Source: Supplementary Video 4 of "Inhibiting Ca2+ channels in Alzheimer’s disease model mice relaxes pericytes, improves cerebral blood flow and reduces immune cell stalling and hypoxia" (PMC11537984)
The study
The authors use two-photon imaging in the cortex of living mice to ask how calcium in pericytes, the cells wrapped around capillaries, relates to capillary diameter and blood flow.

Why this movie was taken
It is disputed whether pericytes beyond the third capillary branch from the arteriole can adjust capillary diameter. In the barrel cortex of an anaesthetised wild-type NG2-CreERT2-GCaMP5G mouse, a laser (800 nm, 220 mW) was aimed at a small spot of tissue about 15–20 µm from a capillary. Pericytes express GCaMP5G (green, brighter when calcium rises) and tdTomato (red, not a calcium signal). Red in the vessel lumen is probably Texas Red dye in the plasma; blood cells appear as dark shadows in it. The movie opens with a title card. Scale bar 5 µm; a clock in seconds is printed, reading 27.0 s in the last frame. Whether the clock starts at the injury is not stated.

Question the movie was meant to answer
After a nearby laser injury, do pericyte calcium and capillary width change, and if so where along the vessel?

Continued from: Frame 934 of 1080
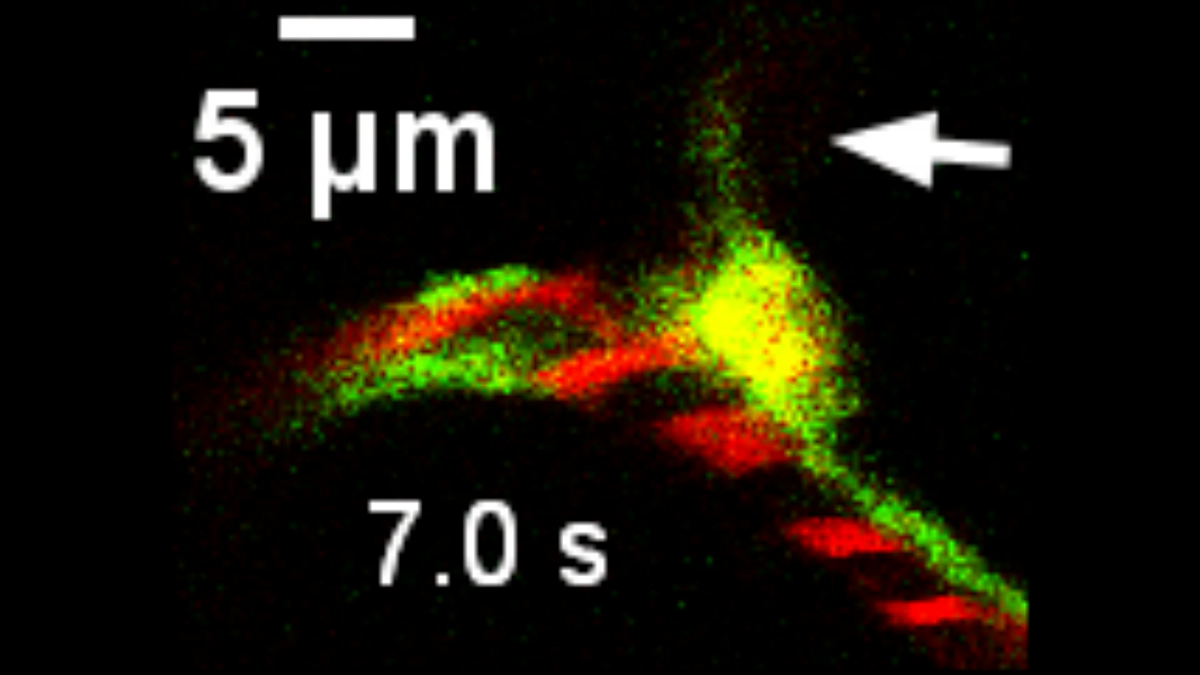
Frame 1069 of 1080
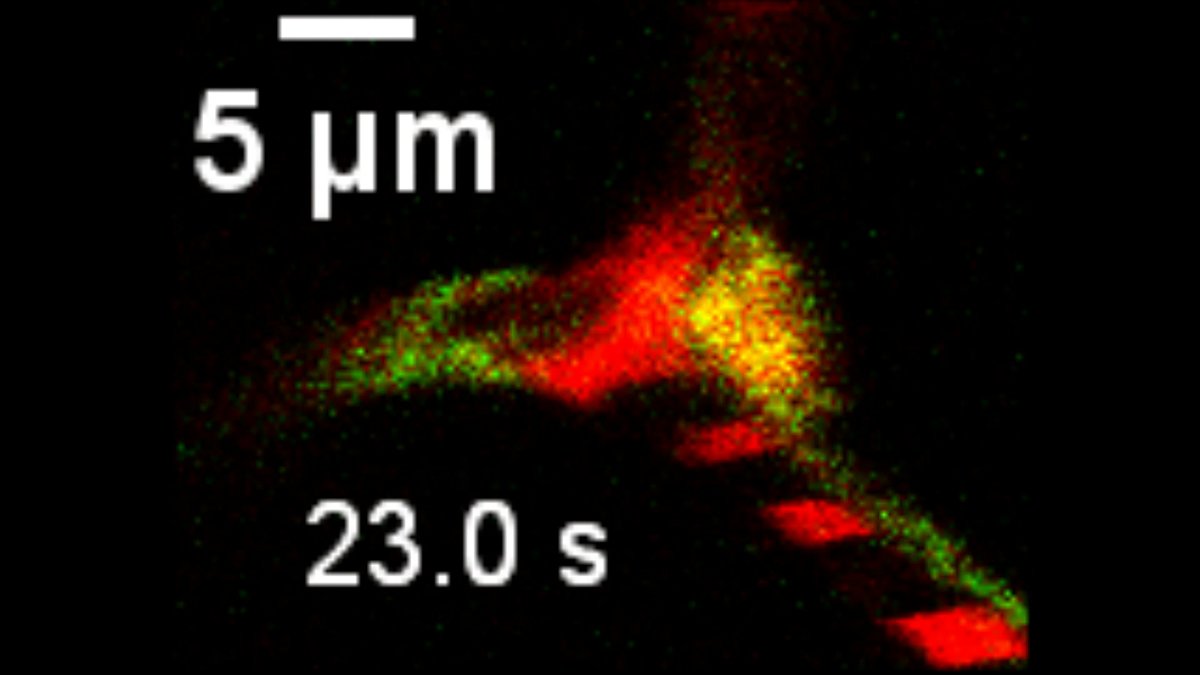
The branch at the arrow reopens after the pericyte's calcium has begun to fall. Its lumen still lacks a plasma column at 12.0 s, although dye is back in the branch mouth beside the soma from 11.0 s. Faint dye appears past the neck at 13.0 s, and from 14.0 to 16.0 s plasma fills the branch, brightest at 16.0 s when the mouth has darkened again, as a passing slug would. From 17.0 s a dim column about 4 µm wide remains, with only about a fifth of the resting dye signal. The block therefore lasted more than 10 s, clearly longer than in the previous vessel, and was at least partly reversible.

GCaMP5G drops in the soma by 10.0 s and has lost most of its rise in the process at the arrow by then, some 4 s before plasma passes; it is lower still at 23.0 s, after a brief soma flash at 21.0 s. That order fits relaxation of the pericyte's grip better than the previous recording did. The mouth cannot tell us, since it also held dye early in the block. A lodged blood cell could still have left once the neck loosened. The lower branch's cell spacing kept changing, so supply persisted throughout.

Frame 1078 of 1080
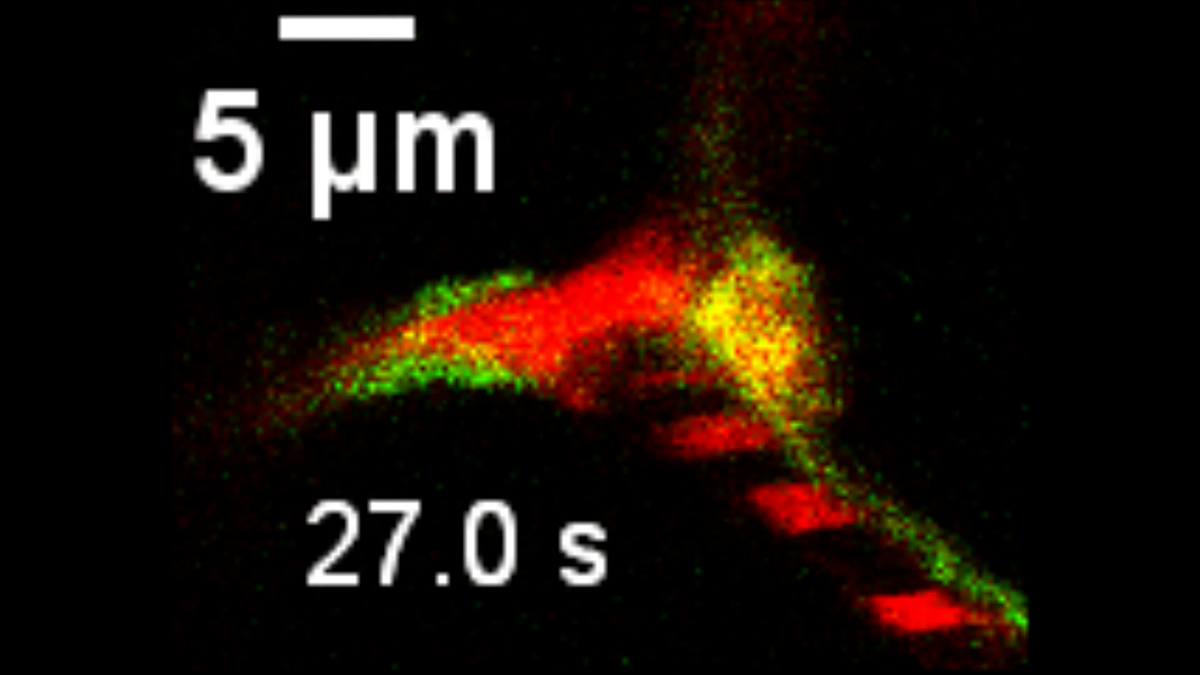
The capillary branch that stalled keeps its dim plasma column, still about 4 µm wide, in every image from 23.0 to 27.0 s. Its dye signal is above the level during the block but only about a fifth of that before injury, so the branch is open to plasma yet not back to its resting state. A lumen packed with blood cells, a narrower tube or a small focus shift could each dim it. No separate blood-cell shadows can be followed there, so steady flow remains unproven. The other two branches keep exchanging plasma slugs and cells, including a long slug beside the soma with a long dark stretch beyond it in the lower one at 25.0 s.

The pericyte's calcium has not fully settled: GCaMP5G brightens in the soma at 24.0 s and falls back by 25.0 s, while processes along both flowing branches stay visible and the one on the reopened branch is faint. The brief brightening closes nothing.

Across the three recordings, injury raised pericyte calcium, with slimming or temporary loss of plasma beside soma or processes. In this last one, calcium was high before plasma left and falling before it returned. This supports local pericyte constriction, but possible trapped cells leave causation unproven.

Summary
Pericytes grip capillaries with a soma and thin processes. Raised calcium can activate actomyosin, and a slight squeeze may slow or trap blood cells. Three recordings, probably of different pericytes, show GCaMP5G bright in soma and processes in the first images after nearby injury.

In the first, a quiet pericyte (−30 to −1 s) is bright at 0.0 s. Its capillary has slimmed from about 5.0 to 3.5 µm beneath a process, reaches about 3.1 µm by 10–15 s and stays slim to 28 s as calcium partly falls, while blood keeps moving.

In the second, a junctional pericyte's branch carries changing blood-cell shadows from −30 to −1 s, lacks plasma from 0 to 2.0 s, and carries it again at 2.5 s, before calcium in the soma clearly falls by about 15 s.

In the third, calcium is at its peak at 0.5 s while one of three branches still holds plasma; that branch then lacks a plasma column from 1.5 to at least 12 s, while the other two slim by about a fifth but flow. Calcium drops by 10 s, plasma passes at 14–16 s, and a dim column about 4 µm wide remains.

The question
Mostly answered. Pericyte calcium rises after injury in all three recordings (frames 184, 424 and 790). The first capillary slims most beneath a process beside the soma (frames 184–238), and the third pericyte's open branches slim under its processes. In the second and third, plasma disappears just beyond the soma, near a process (frames 424 and 790), and returns later (frames 503 and 1051–1055). The wider vessel beside the second pericyte keeps its width.

True width cannot be measured during the blocks, because a trapped cell also excludes dye. The onset of narrowing falls in the interruption at injury, but in the third recording calcium rose before the plasma left and fell before it returned. No uninjured control or calcium blocker is shown, and branch order is not stated here. In the paper's Supplementary Video 5, the same kind of injury raised no calcium in a second-order pericyte or arteriole muscle: their GCaMP5G dipped and the vessel did not narrow. The response is therefore not an automatic effect of the laser, and contraction beyond the third branch is supported though not proven.

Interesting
First, one pericyte's branches had different fates. In the third recording, all three slimmed under calcium-rich processes but only one lost its plasma (frame 790). Local contractile machinery, wall geometry or a lodged cell could decide which closes. I am confident of the difference, not its cause; labelling blood cells and imaging processes in three dimensions would test this.

Second, block and whole-cell calcium can separate. The second branch carried plasma again while the soma was still near its peak (frame 503). Calcium in the process at the arrow had just dipped, so it may have relaxed first, or upstream pressure freed a cell. I am only moderately confident, since the dip is one image; fast line scans of width, flow and process calcium, continued through the injury, would test this.

Third, after injury the plasma and cell bands in the third recording's lower branch became longer, with long slugs and dark stretches (6.5 and 25.0 s) not seen before it. Slower flow, or uneven sharing of red cells at the junction, could explain this, and tissue there might briefly receive less oxygen. I am fairly confident of the change, not its cause; counting red cells in every branch before and after injury, with oxygen imaging, would test this.

